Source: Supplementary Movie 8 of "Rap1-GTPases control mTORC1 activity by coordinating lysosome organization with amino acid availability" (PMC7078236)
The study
The authors work with cultured human cells and ask how small GTPases of the Rap1 family, nutrient supply and the cytoskeleton relate to the organisation of lysosomes and to growth signalling by the kinase complex mTORC1.

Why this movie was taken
It is part of a test of whether the actin cytoskeleton has a role in lysosome behaviour. The cells are U2OS (human osteosarcoma line) stably expressing LAMP1-mCherry, which marks lysosomes, shown here as white on black. They had been treated with 0.1 µM latrunculin A, a drug that blocks actin polymerisation, for 30 minutes; a companion movie shows cells given only the solvent DMSO. Actin itself is not labelled in this movie. It is a single panel, a live confocal time-lapse on one plane, at 37 °C. The red numbers give seconds from the first frame (0 to 119 s, about one frame per second). Scale bar 10 µm, in the first frame only.

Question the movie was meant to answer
How are the marked lysosomes distributed, and how, if at all, do they move over two minutes when actin polymerisation is blocked?

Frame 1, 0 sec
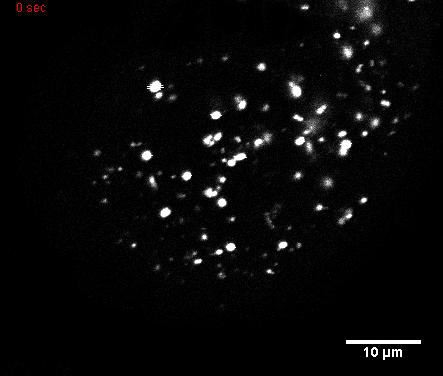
Lysosomes are the cell's acidic degradative compartments and also a platform where nutrient signals activate mTORC1, so where they sit can influence growth signalling. LAMP1, the tagged protein, spans their limiting membrane, although it also marks some late endosomes. In other work, lysosomes travel along microtubules, outward by kinesins (through BORC and Arl8) and inward by dynein (PMC9452499), while actin patches in neuronal dendrites block or tether them (PMC6669925). Latrunculin A sequesters actin monomers, so filaments that turn over are not replaced; with microtubules not directly targeted, the experiment asks what arrangement and movement remain.

After 30 minutes of drug, this cell holds many separate LAMP1-positive organelles scattered over roughly 40 µm, rather than one compact cluster. They range from faint, probably small or partly out-of-plane vesicles to bright bodies about 1–1.5 µm across. Several sit in pairs or short groups, which could be contact, fusion or simply overlap. A very faint diffuse signal reaches several micrometres beyond them and ends at a rounded outline, probably the cell edge, so most stay clear of the rim; at the upper right they continue to the border of the field. The nucleus is unlabelled, so I can't say which are perinuclear. Nor does one frame reveal motion, the extent of actin loss, or whether the drug caused this dispersal; that needs the DMSO movie.

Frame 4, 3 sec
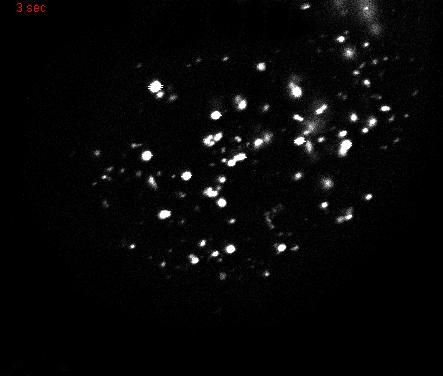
With actin polymerisation blocked, the lysosomes are still moving, but unevenly. Most of the large bodies in the middle of the array hold position to within a fraction of a micrometre over 3 s, as though anchored or caged, whereas many toward its margins shift. At the lower-right margin two lysosomes each travel about 0.8 µm, roughly 0.25 µm/s, outward and almost in parallel while nearby lysosomes stay put, so stage drift can't explain it. Motors on microtubules could drive this, but their parallel paths also fit local flow or deformation of cytoplasm. Several lysosomes along the lower margin also shift, some by under half a micrometre and one by about 0.9 µm.

In the upper-right part of the array, neighbours move in different directions, which suggests individual transport or jostling rather than one bulk flow. A small group near the moving pair changes shape without dispersing, perhaps because its members are in contact. Faint vesicles change too much between frames to track.

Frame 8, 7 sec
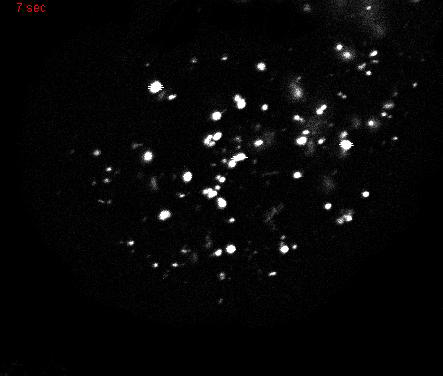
Motion stays mixed with actin polymerisation blocked. The large central lysosomes barely shift over 4 s, whereas several near the margins keep moving. In the upper-right region, one small lysosome climbs steadily about 1 µm (roughly 0.3 µm/s), while a neighbour travels about 1.5 µm in nearly the opposite direction. Bulk flow would not easily send close neighbours opposite ways, so each is moving individually. Motors on microtubules, which are unlabelled, could pull them, but moves this short also fit random jostling in the cytoplasm.

At the lower-right margin, the lysosome farther out drifts, then jumps back about 1 µm in the last second; the one inside it wanders by about half a micrometre. This uncoordinated wandering weakens the earlier shared-flow explanation. Reversals could reflect competing kinesin and dynein, a loose tether or undirected movement.

Between 5 and 6 s, some lysosomes blur while others sharpen across the cell, suggesting a change in focal plane. The dimming of several lysosomes therefore can't be read as loss or fusion.

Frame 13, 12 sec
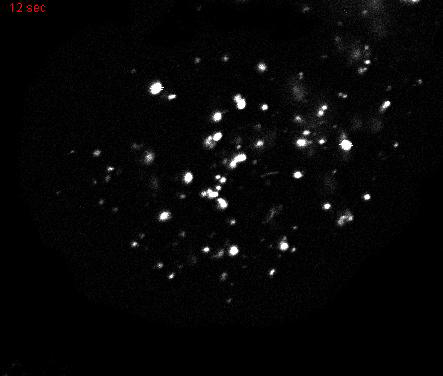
Lysosomes keep up the same uneven motion without filling the cell or collapsing together: large central bodies hold position to within about 0.1 µm over 5 s, while smaller ones near the margins travel short distances. Along the lower margin, one moves about 1.1 µm farther outward from 9 to 12 s (roughly 0.35 µm/s). Nearby, another brightens into view and moves about 1 µm outward, then slows. Such short moves could be intermittent motor transport or undirected jostling; over a few seconds the two look alike.

The lower-right pair swings by about half a micrometre, the inner lysosome returning almost to its start, as expected of confinement. Their steps partly match over these few seconds, so brief shared local movement can't be excluded.

One upper-right lysosome blurs over several seconds and another leaves the plane in the last second; focus shift or axial movement could explain both. A faint straight LAMP1 thread stays put, possibly a tubule.

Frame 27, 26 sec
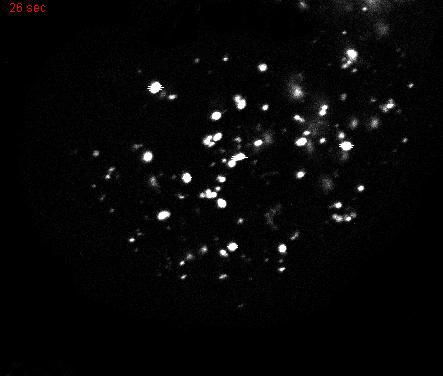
Lysosomes keep their dispersed arrangement over these 14 s, with short moves at the margins and little net displacement in the centre, where most large bodies stay within about 0.2 µm of their starting points. At the lower margin two neighbouring lysosomes travel roughly 1.5–2 µm sideways in the same direction between 12 and 19 s, then largely stall, while a large one nearby stays put. They could share a track or a local movement of the cytoplasm; either way, such movement does not need ongoing actin polymerisation.

The lower-right pair now parts company. The inner lysosome shows no lasting displacement until about 17 s, then creeps outward about 1.3 µm to the neighbouring small group, while the outer one wanders and ends roughly 1.4 µm from its start. A common flow therefore cannot explain all their movement. That small group rearranges from a compact ring-like patch into a row, so its members are probably separate organelles jostling in contact.

In the last 2 s, hazy bodies sharpen across the cell, including one in the upper right, so focus shift explains its sudden brightness better than fusion does.

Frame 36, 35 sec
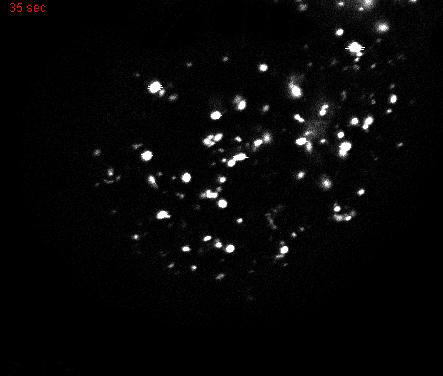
Individual lysosomes keep making short moves with actin polymerisation blocked, and some now go inward. At the lower margin, a small lysosome waits until about 29 s, then covers roughly 1.3 µm in 5 s to reach a larger neighbour that barely moves. A local flow should have carried both, so the small one moves alone; dynein on microtubules could pull it, or undirected wandering could end in contact. The two end close together, but their signals show only proximity, not fusion.

The outer lysosome at the lower-right margin moves about 1.5 µm outward by 30 s, then mostly retraces its path. Such reversals fit opposing motors, an elastic tether or undirected movement. In the upper right, a large lysosome shifts about 1 µm while small companions separate from it, so size alone does not immobilise these organelles. The central array remains nearly fixed.

Several hazy bodies, especially in the upper right, sharpen together in the last second, so a focus shift explains this brightening better than new lysosomes.

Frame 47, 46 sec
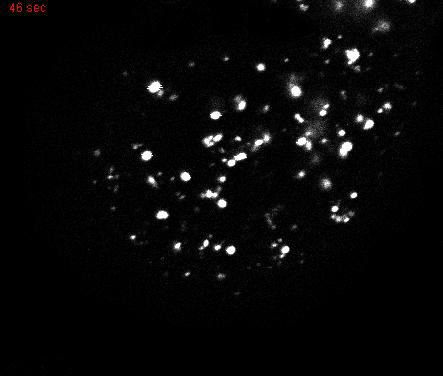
Lysosomes continue their intermittent short-range movement with actin polymerisation blocked, and several marginal ones now move toward the array. In the upper right, one waits until about 40 s, then travels roughly 2 µm inward by 46 s (about 0.4 µm/s). The outer lysosome at the lower-right margin first wanders, then shifts about 1.5 µm inward in the last 2 s. Their different timing argues against the whole cell contracting and fits individual movement, by dynein, by recoil of a tether or by undirected jostling. Along the lower margin, one lysosome moves sideways about 1 µm by 39 s and stalls, while a small one nearby goes outward.

At the right margin, a bright body resolves into two or three puncta around 42 s and is then a separated pair. This could be fission, but a cluster coming apart is equally possible. The small lower-right group likewise opens into an arc of puncta, supporting separate organelles. Large central lysosomes remain nearly fixed, so the dispersed pattern persists.

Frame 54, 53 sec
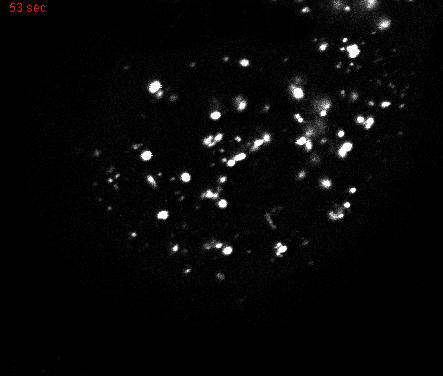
Lysosome transport remains sporadic, and one of the clearest long runs so far occurs with actin polymerisation blocked. At the upper margin, a round lysosome that sits apart from its neighbours glides about 2 µm in 7 s, steadily at roughly 0.3 µm/s. It moves sideways along the array rather than inward or outward, while fainter LAMP1 bodies nearby barely move. This persistence fits motor transport on a microtubule, but the motor's identity can't be read from the direction.

At the lower right, a lysosome beside the small group shifts about 0.7 µm in the first second, slows, then moves outward by about 1 µm. The group itself closes from an open arc into a compact patch, so its spreading was reversible. Along the lower margin, another scattered cluster also gathers around its large member, suggesting contact or loose tethering; fusion isn't demonstrated. In the upper right, one body resolves into two puncta, then only one remains clear, so fission, merging and overlap are indistinguishable. The central lysosomes still hardly move.

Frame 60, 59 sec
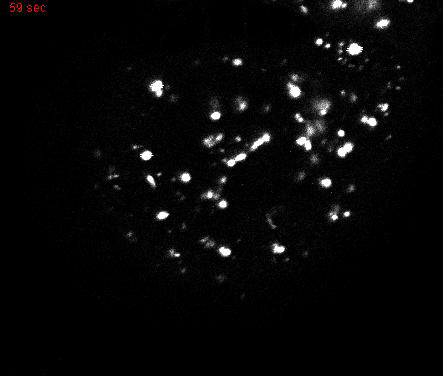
Lysosome transport stays intermittent with actin polymerisation blocked, and the long run seen earlier is ending. At the upper margin, the gliding lysosome covers about 0.4 µm in the first second, then slows to roughly 0.1 µm/s as it nears a fainter LAMP1 body. Motors detaching or a local obstruction could produce that slowdown. Beside the small lower-right group, one lysosome barely moves until about 57 s, then steps about 0.7 µm along the group in a second, consistent with renewed motor pulling or release of a tether.

Along the lower margin, a small lysosome closes on its large neighbour and can't be separated from it at 57 s. The joint body is still lobed, so docking or overlap is as likely as fusion. The cluster nearby also tightens. Central lysosomes stay nearly fixed and the array neither gathers nor spreads. Several lower lysosomes dim while hazy bodies near the top sharpen, so focus or axial movement may contribute.

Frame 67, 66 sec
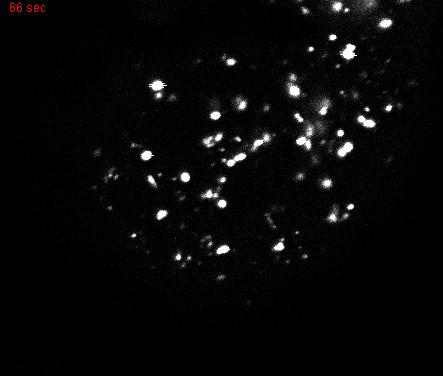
Lysosomes still start and stop individually with actin polymerisation blocked, and the outer lysosome of the lower-right margin now joins the small group there. It blurs at 59–60 s, sharpens again at 61 s and reaches the group by 66 s, about 2.5 µm from where it began (roughly 0.4 µm/s), while a large neighbour stays put, so local flow is unlikely. A motor or a tether could have drawn it in, but its bent path also fits undirected movement that ends in contact. In the upper right, two small lysosomes that began about 1 µm apart end about 3 µm apart; such opposed movement again argues against bulk flow. The upper-margin glider creeps on at about 0.1 µm/s, so it has slowed without stopping.

At the right, a touching pair looks like a single body at 60–61 s, then separates by 62 s. This reversal fits brief contact or overlap better than fusion, a warning for other apparent mergers. The bright central chain starts to break into puncta, suggesting a row of lysosomes, although a beaded tubule or focus change remains possible. Most other central lysosomes stay fixed, and the dispersed pattern persists.

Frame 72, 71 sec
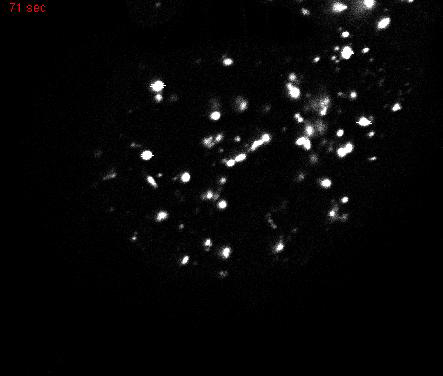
Lysosomes at the margins still move and regroup individually with actin polymerisation blocked, and one now makes a fast, straight run. Near the right margin, a faint lysosome pauses or drifts outward until 68 s, then runs inward almost 3 µm in 3 s (roughly 0.9 µm/s). Random jostling would hardly give that speed and straightness, so dynein on a microtubule is a likely driver, and it works without ongoing actin polymerisation.

In the upper right, a small LAMP1 body that can't be resolved at 69 s lies about 2 µm from the centre of a large lysosome at 70 s, and about 2.5 µm from it at 71 s. It could have been pulled off the large one within a second, or have come into focus there, so neither fission nor a broken contact is shown. The nearby touching pair compacts, then a small body separates from it by 71 s. Elsewhere contacts tighten: two lower-margin clusters condense from several puncta into compact bodies, though fusion, overlap and loss of members from focus look alike here. The central lysosomes still stay nearly fixed, and the array remains dispersed.

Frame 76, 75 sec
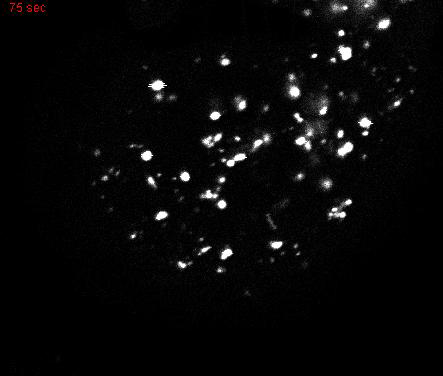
Lysosomes at the margins still start and stop independently with actin polymerisation blocked. Near the right margin, a small one, probably last interval's inward runner, covers about 1.2 µm more in the first second, then stalls and slips back slightly, as expected if dynein pulling ends or meets opposition. Just above it, another shifts about 0.8 µm inward, mostly early, and stops beside a large, nearly fixed neighbour. In the upper right, the small body that recently appeared beside a large lysosome hovers for about 3 s, then steps roughly 0.8 µm away from the array's centre; a motor or undirected jostling could produce a step this short.

The lower-right group resolves into at least four puncta, again arguing for separate organelles. Small LAMP1 puncta also appear at several margins while central and upper bodies blur, so a focus shift explains them better than widespread fission. That shift may also explain the central chain's uneven dimming. Most large central lysosomes remain in place.

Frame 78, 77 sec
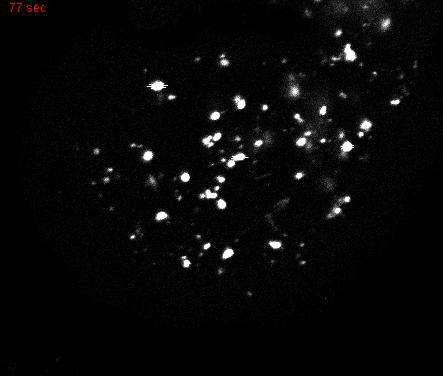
Most lysosomes hold position over these two seconds, and much of the apparent change comes from a new focus shift between 76 and 77 s, when large central and upper bodies blur while small ones elsewhere sharpen. That shift helps explain some contacts. In the bright two-lobed body at the right, one lobe stays sharp while the other fades to haze, so it probably contains two lysosomes at different depths rather than one merging. The lower-right group likewise loses distinct puncta without clear evidence of fusion.

Some movement remains with actin polymerisation blocked. In the upper right, the small lysosome near the large one shifts back toward it by about 0.4 µm in the first second, then by 77 s is a dim spot slightly farther out. Such back-and-forth fits opposing motors, a loose tether or undirected movement. The large body gains a lobe at 77 s and other small bodies sharpen beside it, but the dim spot still lies apart, so this lysosome has probably not docked. The dispersed arrangement is unchanged.

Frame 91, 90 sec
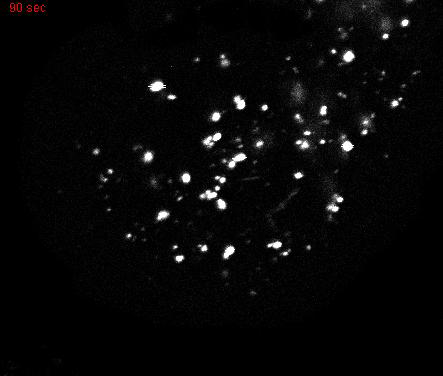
Lysosomes keep moving individually with actin polymerisation blocked, and at the upper-right border of the field a bright one runs inward about 2.5 µm in 3 s from 82 s (roughly 0.8 µm/s), then stops and hovers. Speed, straightness and an abrupt stop fit a motor engaging and releasing. At the lower margin, a small lysosome waits until about 82 s, then moves roughly 1 µm inward by 84 s; by 86 s two small bodies lie there, one beside a large, nearly fixed neighbour, so its further course is ambiguous. In the upper right, another small lysosome goes outward about 1.6 µm between 86 and 90 s, so movement occurs in both directions.

The large upper-right body loses its lobes and becomes round by 86 s, leaving one small neighbour separate; fusion, tighter contact and departure of companions remain possible. One large body near the upper-right border blurs during a cell-wide focus shift at 82 s. Another, at the right, fades later while a close neighbour stays sharp, so it may have moved axially.

A second LAMP1 thread, diagonal, at the lower right reaches about 2 µm farther by 88–90 s than at a similar focal level in the first half-minute, which supports a tubule extending or shifting. Central lysosomes remain nearly fixed.

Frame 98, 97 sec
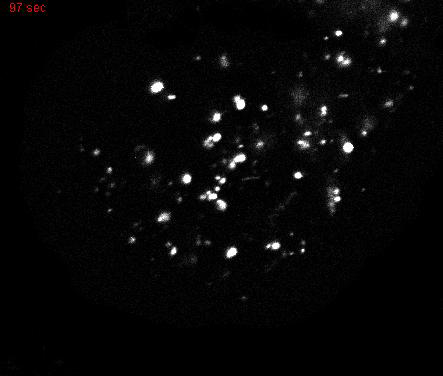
Lysosomes go on making short, independent moves with actin polymerisation blocked, and along the lower margin two near neighbours now travel differently. One moves about 1 µm inward by 94 s and then nearly stops, while the other slides roughly 2 µm sideways and outward by 95 s (about 0.4 µm/s), blurring as it leaves the focal plane. The large lysosome beside them stays within about 0.3 µm, so individual movement, motor-driven or undirected, remains likelier than local flow.

In the upper right, the large body that had become round elongates by 92 s and resolves into lobes from 94 s. This weakens fusion as the reason for its rounding and favours tight contact or overlap, although fission is possible. Small bodies sharpening nearby could be departing members or lysosomes entering focus. The lower-right group again rearranges from a compact patch into a column without dispersing.

The long LAMP1 thread dims in place, so defocus can't be separated from retraction. Central lysosomes remain nearly fixed and the dispersed pattern persists.

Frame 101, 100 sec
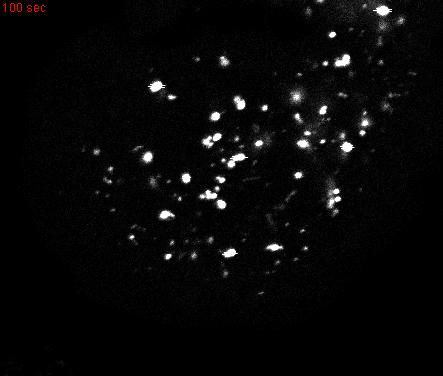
Lysosomes at the margins still move independently with actin polymerisation blocked. A small, faint one at the outer lower margin glides sideways about 2 µm in 3 s, starting near 1 µm/s and slowing to about 0.5 µm/s. Along the same margin another creeps roughly 0.9 µm outward, while larger bodies beside it barely move. In the upper right, a bright lysosome travels about 1.5 µm (roughly 0.5 µm/s) in a nearly straight line and its companion only about 0.4 µm, so flow carrying both is unlikely and a motor is plausible. Its size shows that large organelles can be moved too.

Hazy bodies across the right side and centre sharpen together, and the lower-right group again resolves into at least four puncta, as a focus shift would produce. The long LAMP1 thread brightens in its old place, so its earlier dimming was probably defocus rather than retraction. A lower-margin pair becomes one elongated body, but display saturation there makes contact and fusion indistinguishable. The central lysosomes stay nearly fixed.

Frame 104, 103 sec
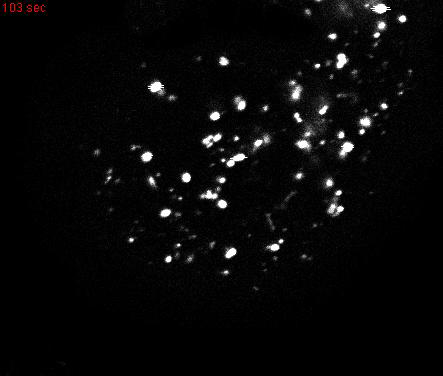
Lysosomes at the margins keep making short independent moves with actin polymerisation blocked. The faint one that had been gliding along the outer lower margin reverses: it drops back about 1.2 µm in the first second, undoing much of its glide, then creeps forward again by about 0.5 µm. Opposing motors could do this, but so could undirected movement. At the lower-right margin, one small lysosome travels about 1.8 µm sideways while another moves roughly 1 µm or more outward, so flow carrying both is unlikely. Within the nearby group, one member steps about 1 µm outward in the last second.

The bright upper-right pair changes from side by side to end on without parting, suggesting sustained contact or tethering. Two elongated lower-margin bodies each resolve into a large lysosome plus a small punctum, which favours contact over fusion, though fission is possible.

Between 102 and 103 s, hazy bodies across the right side sharpen, one into two or three lobes; focus shift explains this best. Central lysosomes remain nearly fixed.

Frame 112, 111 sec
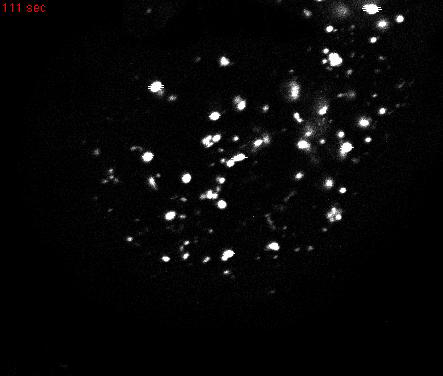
Lysosomes continue their intermittent movement with actin polymerisation blocked. The faint one at the outer lower margin, which had slipped back, goes forward again by about 2 µm by 111 s, but with repeated small back-steps, so an alternation of motors or undirected wandering fits better than one steady run. Another lower-margin lysosome goes outward about 2 µm, mostly after 107 s. At the right, a small one separates about 1.2 µm from a large neighbour that stays put, again favouring individual movement over local flow.

Some large lysosomes move slowly: one on the lower margin and one at the upper right creep at about 0.1–0.15 µm/s. Several upper-right neighbours shift the same way, so local cytoplasmic movement may contribute there. The bright upper-right pair compacts again, and one lower-margin punctum becomes inseparable from its large neighbour; neither demonstrates fusion. The lower-right group tightens into a rosette of distinct puncta. Central lysosomes remain nearly fixed.

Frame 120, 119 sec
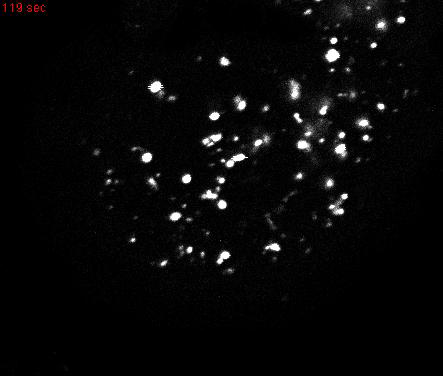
Lysosomes end the two minutes still dispersed and still moving independently with actin polymerisation blocked. At the upper-right margin, one of the largest and brightest covers about 2.5 µm in 3 s from 111 s and has left the field by 115 s, while neighbours move little. At nearly 1 µm/s this is probably motor-driven, so large lysosomes can travel fast as well as creep.

At the right, another large body waits until about 114 s, then shifts roughly 0.7 µm inward in 2 s beside a nearly fixed companion. In the upper right, small puncta rearrange around a lobed body, which ends round; that could be tighter contact or departure of members as easily as fusion. The lower-right rosette opens into a chain, and a lower-margin punctum separates again from its large neighbour, favouring reversible contact.

Central lysosomes remain nearly fixed. Ongoing actin polymerisation is therefore not required for all transport, but whether latrunculin changes its amount or the distribution needs the DMSO comparison.

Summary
Lysosomes are membrane-bound degradative organelles and platforms for mTORC1 signalling. In other work, kinesins and dynein carry them along microtubules (PMC9452499), while actin can stall or tether them (PMC6669925, in dendrites). With actin polymerisation blocked, LAMP1-positive organelles began dispersed over about 40 µm of a rounded cell and remained so at 119 s. Most large central ones hardly moved. Many marginal ones wandered 1–3 µm with pauses and reversals; followed over time, most kept no lasting direction, so random jostling explains much of this as well as motors do. A few moves look truly directed: an upper-margin lysosome glided over 4 µm from about 46 to 66 s and settled beside a fainter body; a small one near the right margin ran inward over 4 µm from 68 to 73 s; and bright ones at the upper right covered about 2.5 µm in 3 s near 82–85 and 111–114 s. Neighbours often stayed put or moved in opposite directions, so bulk flow is not the main cause. Contacts repeatedly tightened and loosened, but no fusion or fission could be established, because repeated shifts in focus made organelles blur, sharpen and apparently merge.

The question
The movie answers the descriptive question clearly for this one cell: lysosomes stay dispersed, with a nearly fixed centre and moving margins. Frames at 0, 35, 66 and 119 s show the lasting distribution; 46–66, 68–73, 82–85 and 111–114 s show the clearest runs. It answers the role of actin only partly. Some directed motion persists after 30 minutes of latrunculin A, so ongoing actin polymerisation isn't strictly required, provided the drug worked; actin is unlabelled, and stable filaments might remain. In the companion DMSO movie, about the same share of lysosomes, roughly half, is nearly fixed, but the mobile ones keep their direction and many make straight runs of 3–5 µm in about 10 s through a broad cell extension. With the drug, such runs are rarer and wandering dominates. That could mean lost organisation of tracks or loss of actin barriers and tethers, but the two cells also differ in shape, crowding and the part imaged, so one cell each can't settle the cause. Nucleus and microtubules are unlabelled.

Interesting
1. Fixed and moving lysosomes coexist, mainly as centre and margin. The DMSO cell also has a nearly fixed dense population, so the drug need not have caused this; in other cells an ER-linked system holds a perinuclear cloud still while the periphery moves (PMC4930482). The difference is clear; the cause here is a guess. Track many cells in 3D with ER, nuclear and microtubule markers, then depolymerise microtubules with nocodazole to separate motor runs from jostling.

2. Lysosomes gather in small groups that change shape without scattering, notably at the lower right from 0 to 119 s; the outer lysosome of that margin joins around 61–66 s. The upper-margin runner also comes to lie against the fainter body from about 70 s. Reversible tethering is plausible; fusion remains possible. Two-colour lysosome labelling, with cargo mixing and fast 3D imaging, would distinguish them.

3. A thin LAMP1 thread near the lower right reaches about 2 µm farther at 88–98 s than at a similar focal level at 9–24 s, and is still long at 119 s, so focus alone does not explain the change. It might be a tubule, as forms in lysosome reformation, or a row of small vesicles. I'm only moderately confident it is continuous. Super-resolution imaging, photobleaching recovery along it and motor inhibition would test this.

